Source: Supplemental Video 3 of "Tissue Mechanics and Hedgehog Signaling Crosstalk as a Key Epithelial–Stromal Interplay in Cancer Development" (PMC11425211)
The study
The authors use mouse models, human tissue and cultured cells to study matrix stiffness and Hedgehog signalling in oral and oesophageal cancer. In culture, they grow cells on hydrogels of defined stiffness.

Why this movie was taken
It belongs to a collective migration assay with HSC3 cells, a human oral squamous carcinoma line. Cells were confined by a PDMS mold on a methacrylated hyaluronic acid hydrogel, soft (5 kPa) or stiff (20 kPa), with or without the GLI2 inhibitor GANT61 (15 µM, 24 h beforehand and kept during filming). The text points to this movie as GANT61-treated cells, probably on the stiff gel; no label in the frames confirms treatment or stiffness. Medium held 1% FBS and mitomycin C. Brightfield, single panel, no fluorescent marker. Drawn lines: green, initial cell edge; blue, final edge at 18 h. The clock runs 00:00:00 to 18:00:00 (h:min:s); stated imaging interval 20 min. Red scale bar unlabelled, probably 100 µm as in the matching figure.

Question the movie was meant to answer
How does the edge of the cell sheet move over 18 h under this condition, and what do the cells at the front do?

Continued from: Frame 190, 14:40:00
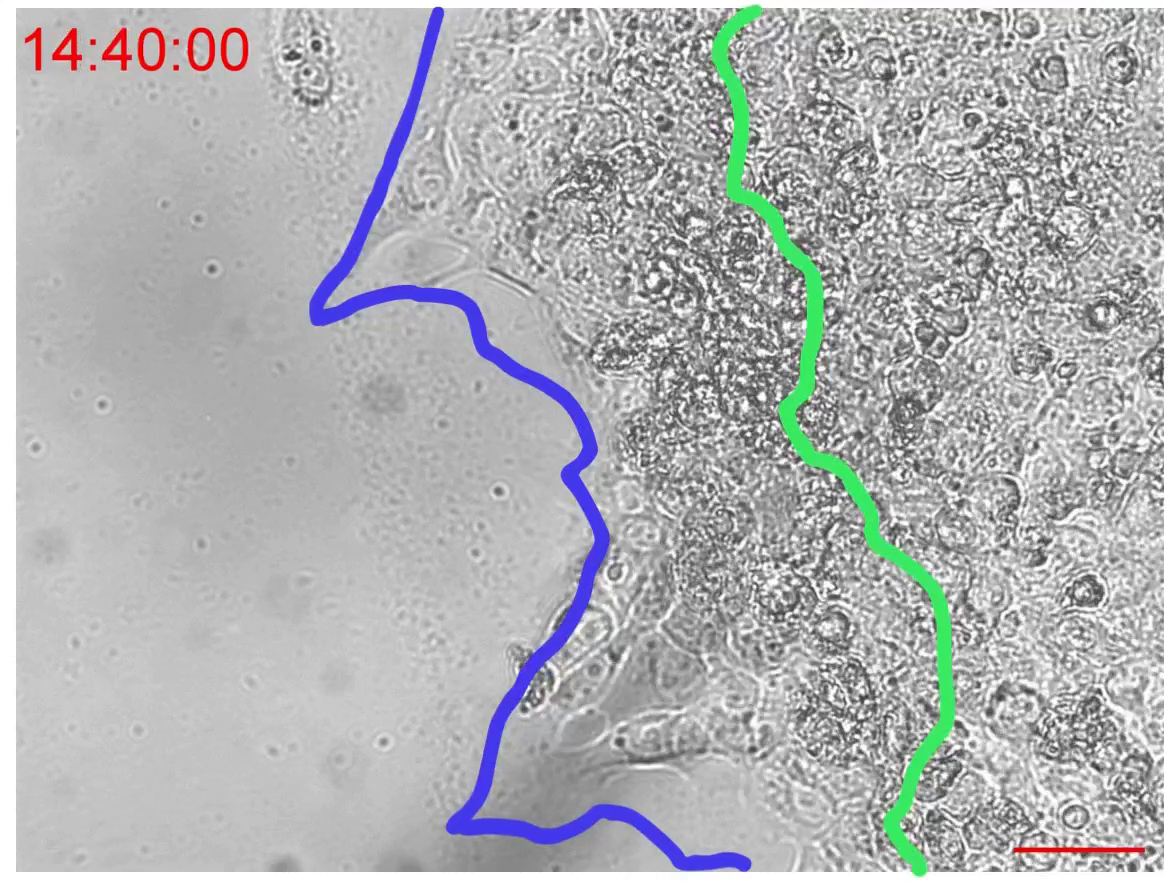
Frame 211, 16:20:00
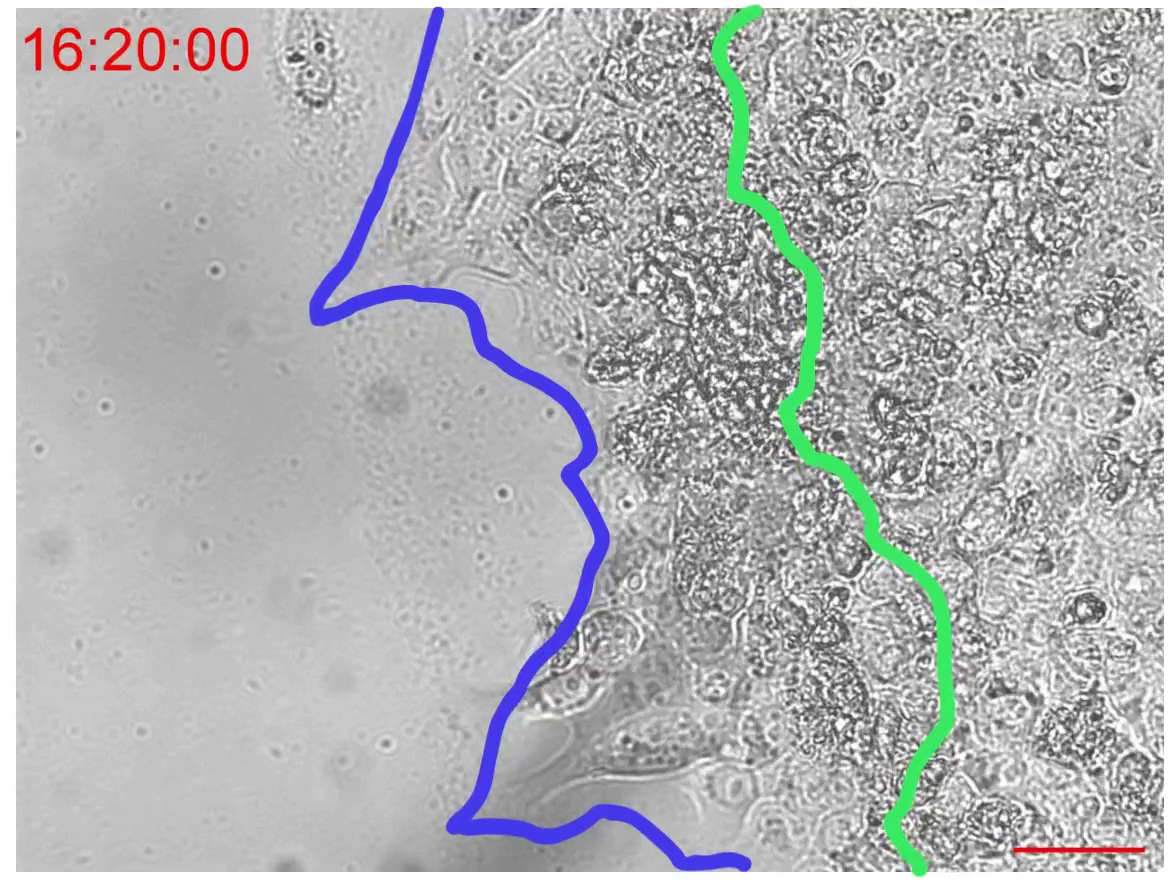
The front now gains ground mainly in the lower bay, while its outermost tips contract. Below the long process, the last wide stretch of bare gel narrows as broad, pale, polygonal cells move in from the lower margin between 15:20 and 16:20, bringing their edge forward by roughly 35 µm. They stay joined to one another and to the process, so this resembles a row of flat cells closing a bay between two anchored flanks. A smooth, rounded lamella spreads near the tip of the process by 16:00 to 16:20. At the upper margin, flattened cells hold the ground gained, with little further advance.

In the middle group, the former lead cell shortens and rounds up, and by 16:20 two compact, pale cells sit close together at the authors' 18 h outline. The angular body moves further along the margin, ending against these cells, which supports pulling by them. Partial adhesion loss with actomyosin contraction fits; sustained single leadership does not.

Behind the front, the lower granular body narrows and lengthens along the margin from about 15:20, while the broad, pale cells spread beside it. Neighbours are probably squeezing or shearing it. Rear cells advance by only 2–3 µm/h and the dense patch creeps, so local rearrangement outweighs collective transport.

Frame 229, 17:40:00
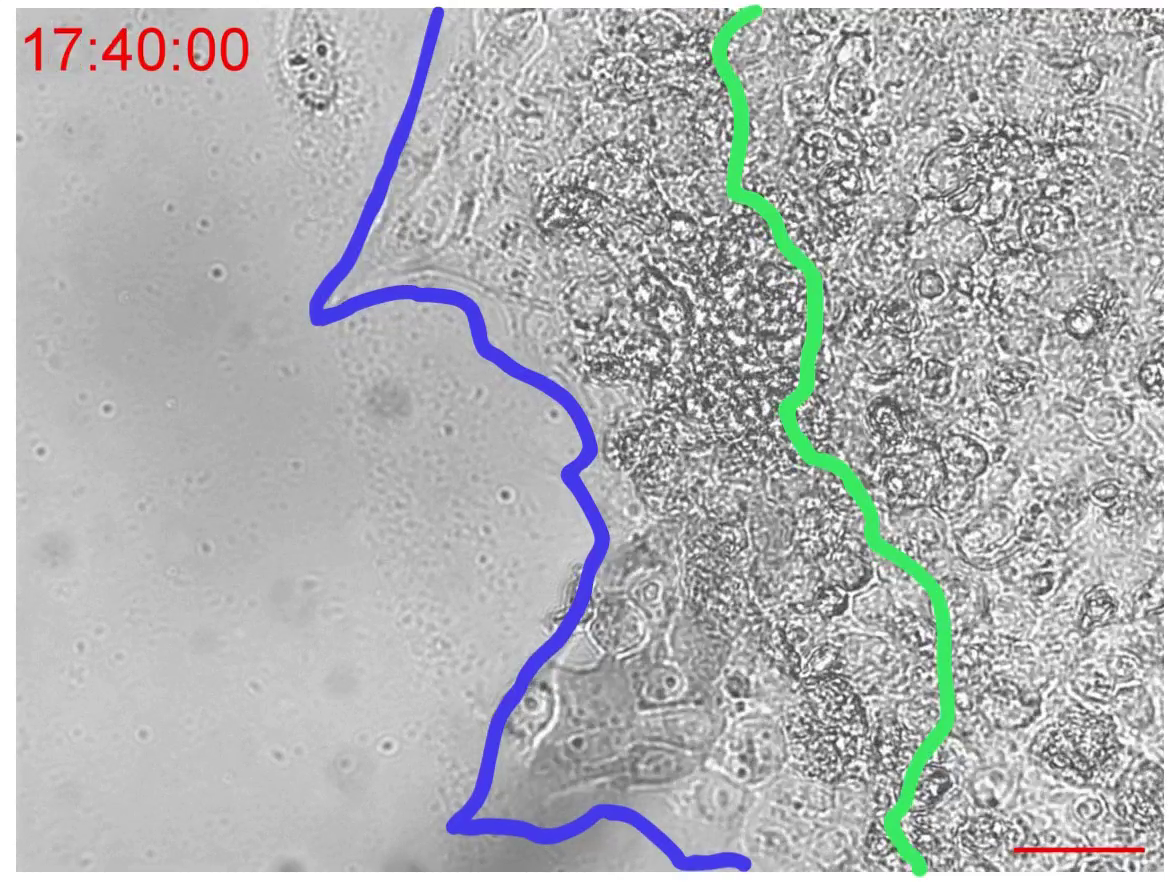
The front now holds the ground it has won, and continuous cell cover replaces thin processes along its lower part. In the middle group, the two pale cells move apart from 16:40 to 17:00. One settles against the authors' 18 h outline and the other stays behind a thin lamella; both keep compact, rounded outlines, so they have changed neighbours more than they have respread. The angular body is drawn slightly further along the margin, again consistent with traction by these cells.

In the lower bay, the rounded lamella gives way by 17:00 to broad polygonal cells, whose probable nuclei become visible as they thin. They fill much of the space along the long process, and the pale cells below it close more of the bay, probably by adhering and spreading while still joined to neighbours. At the upper margin, the curved lamella is replaced by straight strands along a concave edge, suggesting local retraction between anchored points.

The dense patch and the rear dark-rimmed cells only creep forward. Front-cell spreading, rather than bulk transport, therefore maintains the margin; whether GLI2 inhibition limits following requires the control.

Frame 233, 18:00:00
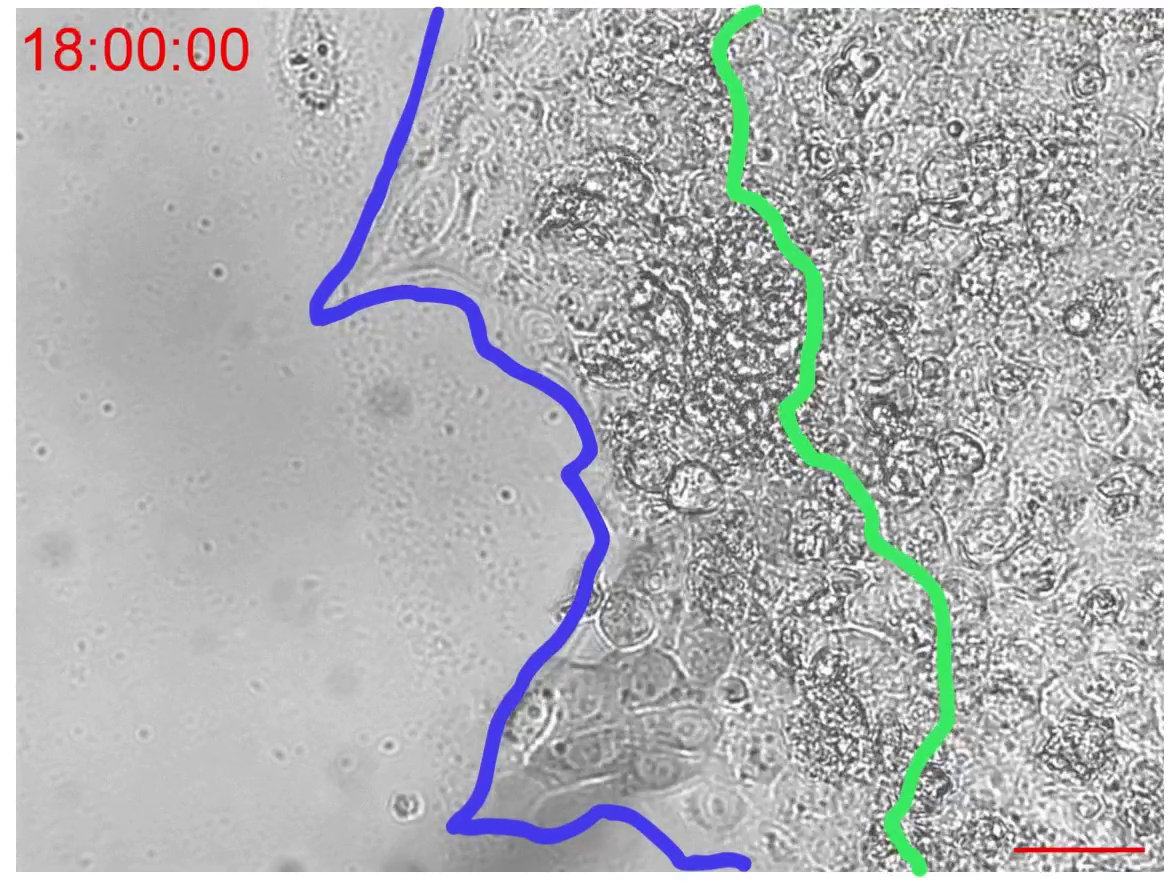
The sheet ends the assay holding its ground. Its edge stays at the authors' 18 h outline while cells rearrange inside it. Along the lower edge of the dense patch, a round, dark-rimmed cell has become distinct since 17:40, beside a second rounded cell. Both have probably loosened their adhesions or been squeezed upward by crowded neighbours. Mitotic rounding is less likely under mitomycin C. In the lower bay, cells shift and round their outlines but still cover the ground won. The small round body newly seen on the gel beyond them has no visible link, so it may be floating or settled.

Over 18 h, the front has advanced unevenly, by roughly 180–410 µm and about 300 µm on average relative to the gel if the bar is 100 µm. The rows far behind moved about 150 µm and the lower granular body about 160 µm. About half of the gain is therefore transport of the whole sheet, most of it early, and the rest comes from flat, spread cells at the edge. Leadership stayed shared and changing. If GANT61 was present, GLI2 inhibition did not abolish migration; whether it slowed it requires the control.

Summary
The HSC3 carcinoma cells move as a cohesive sheet in two ways at once. The whole crowded layer travels toward the gap, and front cells spread thin lamellae onto the gel with cell bodies catching up later, probably through integrin adhesion and actomyosin pulling. With division blocked by mitomycin C, movement and spreading should account for most of the advance.

At 00:00 the sheet is crowded and compact. To about 04:20 even the rear rows move at 14–25 µm/h, and much of the margin crosses the starting line. Following then falls to 5–9 µm/h to 10:20, about 5 µm/h to 13:20, and 2–4 µm/h for most of the rest. The middle group surges around 06:00–06:40, then pauses and partly retracts by 08:20. Advance resumes at the upper margin by 09:20 and in the middle by 10:00, when a cell reaches the final outline. From about 12:00, stretching and retraction exceed transport: the foremost cell lies partly past the outline at 13:20, then shortens by 14:40. Flat cells fill the upper margin by 14:40 and the lower bay from 15:20 to 17:20, and the edge holds to 18:00. Adhesions and contractility are inferred, since brightfield shows only shape.

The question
Partly answered. The sheet advances along its whole visible edge over 18 h but unevenly, by roughly 180–410 µm and about 300 µm on average relative to the gel if the bar is 100 µm. Rear rows move about 150 µm, so about half of the gain is bulk transport and the rest is spreading of flat cells at the edge. Front cells extend lamellae, stretch, retract and respread (03:40, 08:20, 13:20), and leadership passes between neighbours while the sheet stays joined. The study's two other movies, also unlabelled, bracket this one by the authors' own lines: about 280 µm on average here, about 150 µm in Video 1, and at least 510 µm in Video 2, where the front reaches the field's limit and breaks into elongated cells and strands around open gaps. If Video 2 is the untreated stiff gel and this is GANT61, GLI2 inhibition slowed the front and kept it cohesive without abolishing migration. That rests on inferred labels and one field each, and the sheets start at different crowding.

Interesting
1. Following fades before the front settles. The lower granular body moves roughly 160 µm, three-quarters of it by 08:20, and rear rows make half their gain by 05:00, yet cells keep filling the gap ahead. Crowding relief may run out: other epithelial sheets released from confinement at different densities converge on a similar final density [PMC13494834]. Junctions may instead transmit less pull. The slowing is fairly certain, its cause is not. Test by varying starting density, with nuclear tracking and monolayer stress microscopy, with and without GANT61.

2. An angular body on the gel rounds up at 12:40, meets the foremost cell's tip by 13:20, and then travels with these cells along the margin to 17:40. Specks on the gel beside it stay still, so direct pulling is likelier than gel deformation; its early shift, before visible contact, keeps its own motility possible. Test with a membrane label, embedded beads and acute myosin inhibition.

3. A spindle cell entering from outside the field nears the upper margin (13:20), then loses its outline among flattened cells by 14:40. Shape may switch reversibly with contact. Confidence is low, because its origin and joining are unseen. Test with sparse labelling, a wider field, and vimentin and E-cadherin reporters.

